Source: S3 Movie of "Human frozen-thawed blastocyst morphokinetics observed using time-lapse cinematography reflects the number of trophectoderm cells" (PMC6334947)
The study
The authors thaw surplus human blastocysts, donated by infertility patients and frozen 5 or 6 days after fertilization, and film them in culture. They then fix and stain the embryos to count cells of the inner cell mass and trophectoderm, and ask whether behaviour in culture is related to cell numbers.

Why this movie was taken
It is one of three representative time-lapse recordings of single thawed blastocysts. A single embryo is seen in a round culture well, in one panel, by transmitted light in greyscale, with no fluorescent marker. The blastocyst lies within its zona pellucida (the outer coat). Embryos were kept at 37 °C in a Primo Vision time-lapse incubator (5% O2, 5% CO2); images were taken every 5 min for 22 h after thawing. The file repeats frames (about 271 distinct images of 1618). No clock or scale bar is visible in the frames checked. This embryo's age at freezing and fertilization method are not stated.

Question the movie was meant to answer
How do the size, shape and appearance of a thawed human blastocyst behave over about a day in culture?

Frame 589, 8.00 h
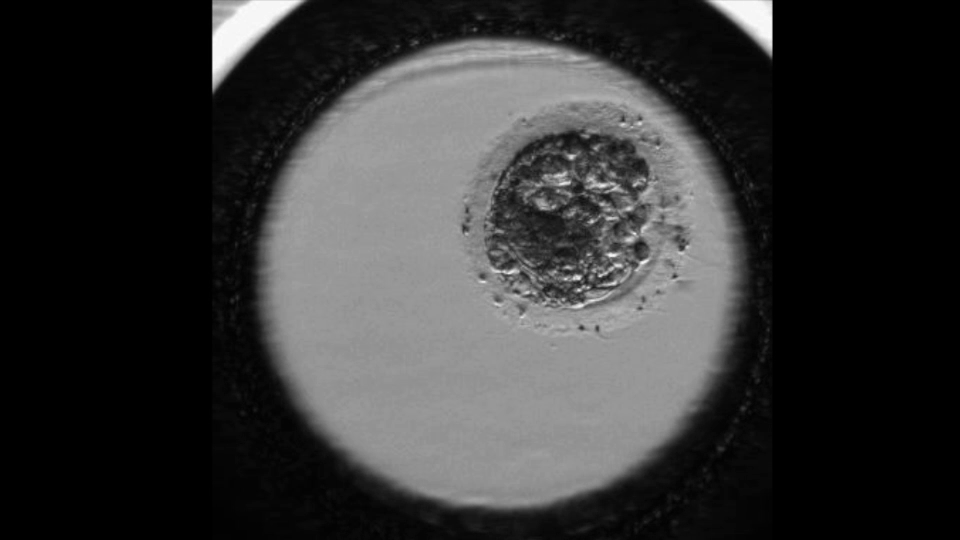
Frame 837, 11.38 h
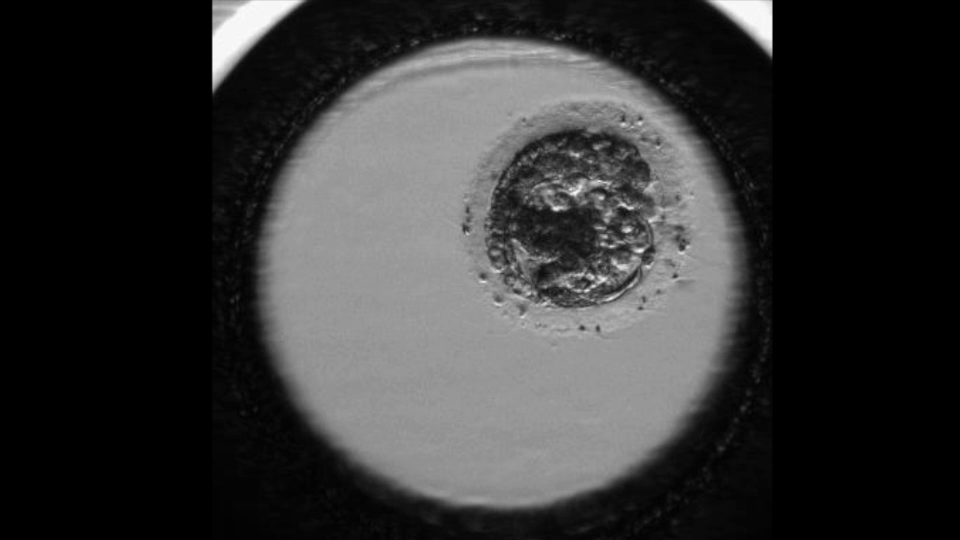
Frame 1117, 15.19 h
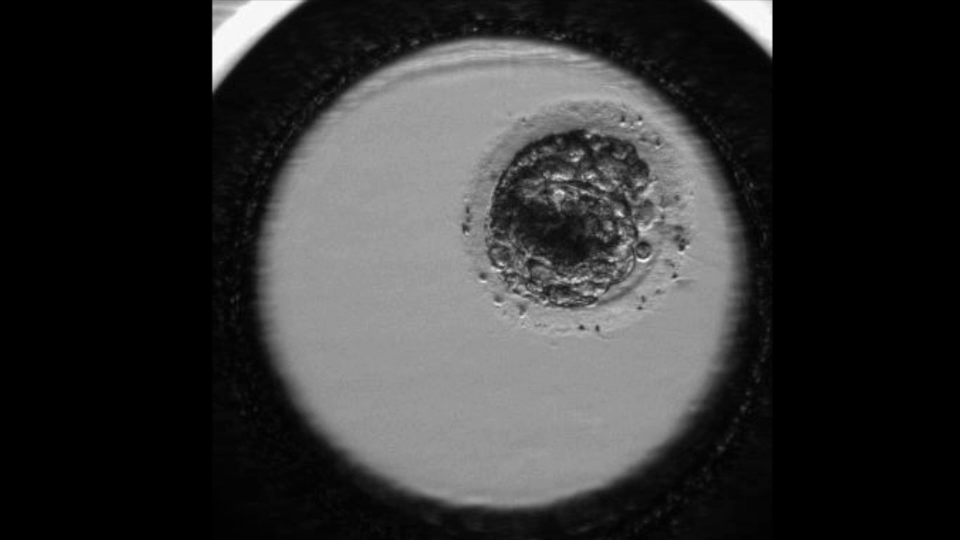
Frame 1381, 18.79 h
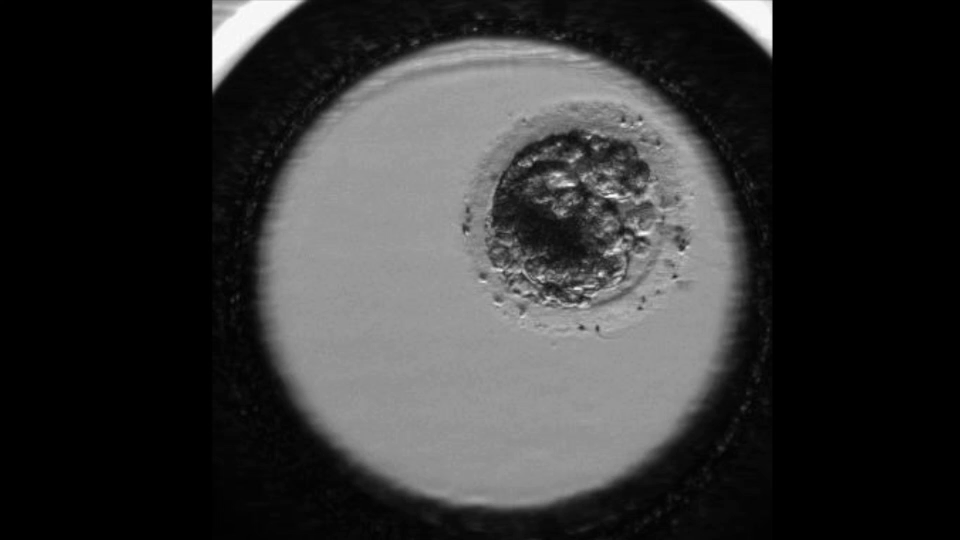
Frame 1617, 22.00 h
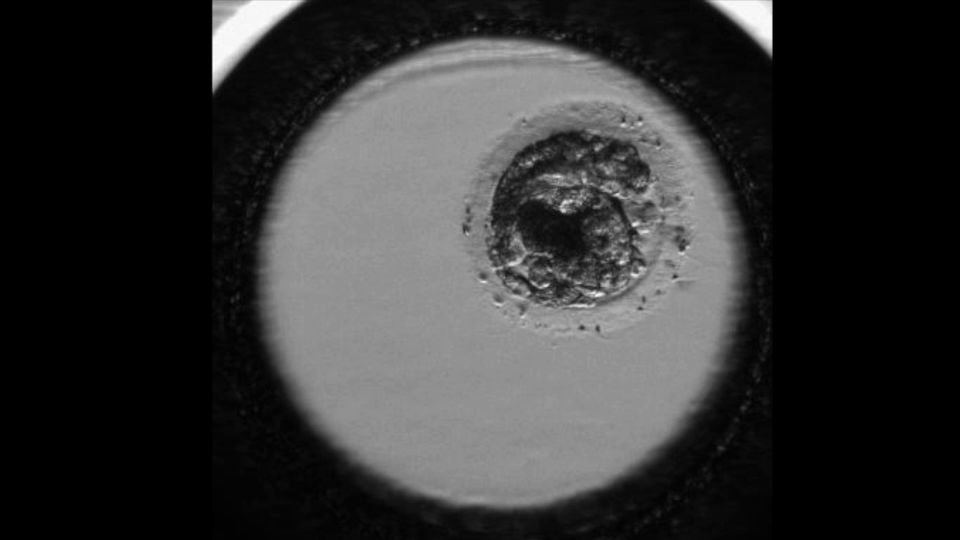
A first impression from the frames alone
A smaller closed epithelial vesicle may be re-forming inside the embryo, leaving the dense crescent and other peripheral cells outside it. Seen: by 13.8-14.4 h a smooth, almost continuous contour encircles the dark clump and its neighbours, separating them from the dense crescent and from rounded cells on the attached side. A thin inner contour is visible again at 15.1-15.2 h and 16.3 h, and a sharp arc at 22.0 h. In the kymograph, the border facing the crescent bows toward the crescent and back between about 8.8 and 13 h, with its peak near the 11.3 h expansion. Inference: the compartment that gains and loses fluid may be this inner vesicle, pushing against a shell of non-participating cells, rather than the whole embryo. That would explain why the outer attached side hardly moves and why no large cavity returns. The notes treat the arc only as slack epithelium. A fold or the equator of a tilted wall in one focal plane could look alike.

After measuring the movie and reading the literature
An inner compartment pulses while outer cells stay
In one thawed human embryo that the authors describe as not expanding, a smaller rounded compartment swelled and shrank in two full cycles while the cells between it and the egg coat moved much less; the video cannot show whether that compartment is sealed off from those cells.

What cannot be settled comes first. Whether the inner compartment is a sealed layer separate from the crescent needs a z-stack and junction stains, which this file does not hold. An automatic closed-contour test also failed to set the key frames apart from others.

The embryo collapses within the first half hour and never regains a large cavity. The first reader proposed that a smaller vesicle re-forms inside it from about 13.8 h, leaving the dense crescent and other peripheral cells outside.

The contour is really there. At frames 985-1060 a smooth line passes up the left of the dark clump, under the crescent and down the right, where it becomes the free edge. The lower left is unclear.

The compartment pulses. The free right edge advances to a peak at 11.3 h, retracts, advances to 16.3 h and retracts again: two full cycles in one embryo, with a third advance unfinished. The line under the crescent peaks at 11.1-11.2 and 16.2 h, with r of 0.90-0.93, and optical flow gives it the expected direction in 4 of 4 half-cycles. The outer crescent moves about 1 px or less and the zona 0.3 px or less. In S2 the same measure shows the wall moving outward 8-40 px at all eight angles.

Some results count against the reading. The left inner line followed in 3 of 4 half-cycles; it did not move outward in the first inflation, and its overall coupling by flow is weak (r=0.15). The left rim moved too, by about half as much. In cycle 1 the crescent's middle moved 1.7 px against 3.9 px for the line, as attached tissue pressed by a cavity would. In cycle 2 it hardly moved. The crescent may therefore be inner cell mass or thick trophectoderm, with the line only its cavity-facing surface. I give the separate compartment about 50% and this rival about 38%.

'Re-forming' is not supported: an inner outline with rounded cells outside is visible at about 0.5 h. The ring becomes clear at 13.4 h after a sudden internal change.

Neither other movie repeats it. S2 shows only cells left on the zona during contraction. Fig 1b of the paper shows the same layout in another still, without comment. Excluded cells in human blastocysts are known (PMC5575028, PMC9883889).

What is left is modest. The paper captions this movie 'no expansion' and says contraction did not occur in that group. This one example has two internal inflation and retraction cycles. What they mean, and how common they are, is untested.

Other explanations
1. Ordinary cavity roof: the crescent is inner cell mass or thick trophectoderm and the line is the cavity-facing surface of one continuous layer. About 38%. For: at frame 1 the cavity already meets the crescent this way; graded motion from line to crescent middle to outer crescent in cycle 1 (3.9, 1.7, 0.6 px) is what attached tissue would give. Against: in cycle 2 the crescent middle moved 0.4 px and then 0.3 px outward while the line retracted 5 px; the wall tucks under a free lobe. Not excluded without 3D.
2. Fold or equator of a tilted wall in one focal plane. About 10%. For: the ring becomes clear at a sudden change (frame 985); left line is inconsistent. Against: top and right move in step in two cycles.
3. Drift, focus or repeated frames. About 2%. Against: zona flow within 0.3 px, checks distinct images.

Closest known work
Nearest: PMC6334947 itself (opened). Fig 1b shows the same layout in a contracting blastocyst; left as new is the repeated small pulsing in the embryo shown as having no expansion, in one embryo.
PMC5575028 (passages opened): cells not incorporated at compaction remain on the outer surface of the human blastocyst; no pulsing inside a shell in the passages read.
PMC9883889 (passages opened): defines excluded and extruded blastomeres left out of the blastocyst; no thawing or pumping in the passages read.
PMC8956752 (passages opened): grades thawed blastocysts by partial re-expansion and cell survival; no inner layer in the passages read.
PMC7813684 (abstract listing only): fragments in the perivitelline space of expanded bovine blastocysts.

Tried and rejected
Closed-path score: not discriminating; the path at frame 1201 strayed into the crescent, so no areas were computed. First ridge tracking lost the top line after about 17 h and the left line before 14 h; the 245 deg track jumped to a static band in cycle 2. Optical flow was then run over both cycles; it supported the top line, but not the left line in the first inflation. My first draft's claim of outward motion on three sides in both cycles is withdrawn. No scale bar, so pixels were not converted. Eight literature searches listed no abstract describing a pulsing vesicle inside a static shell; they cover titles and abstracts of open papers only.

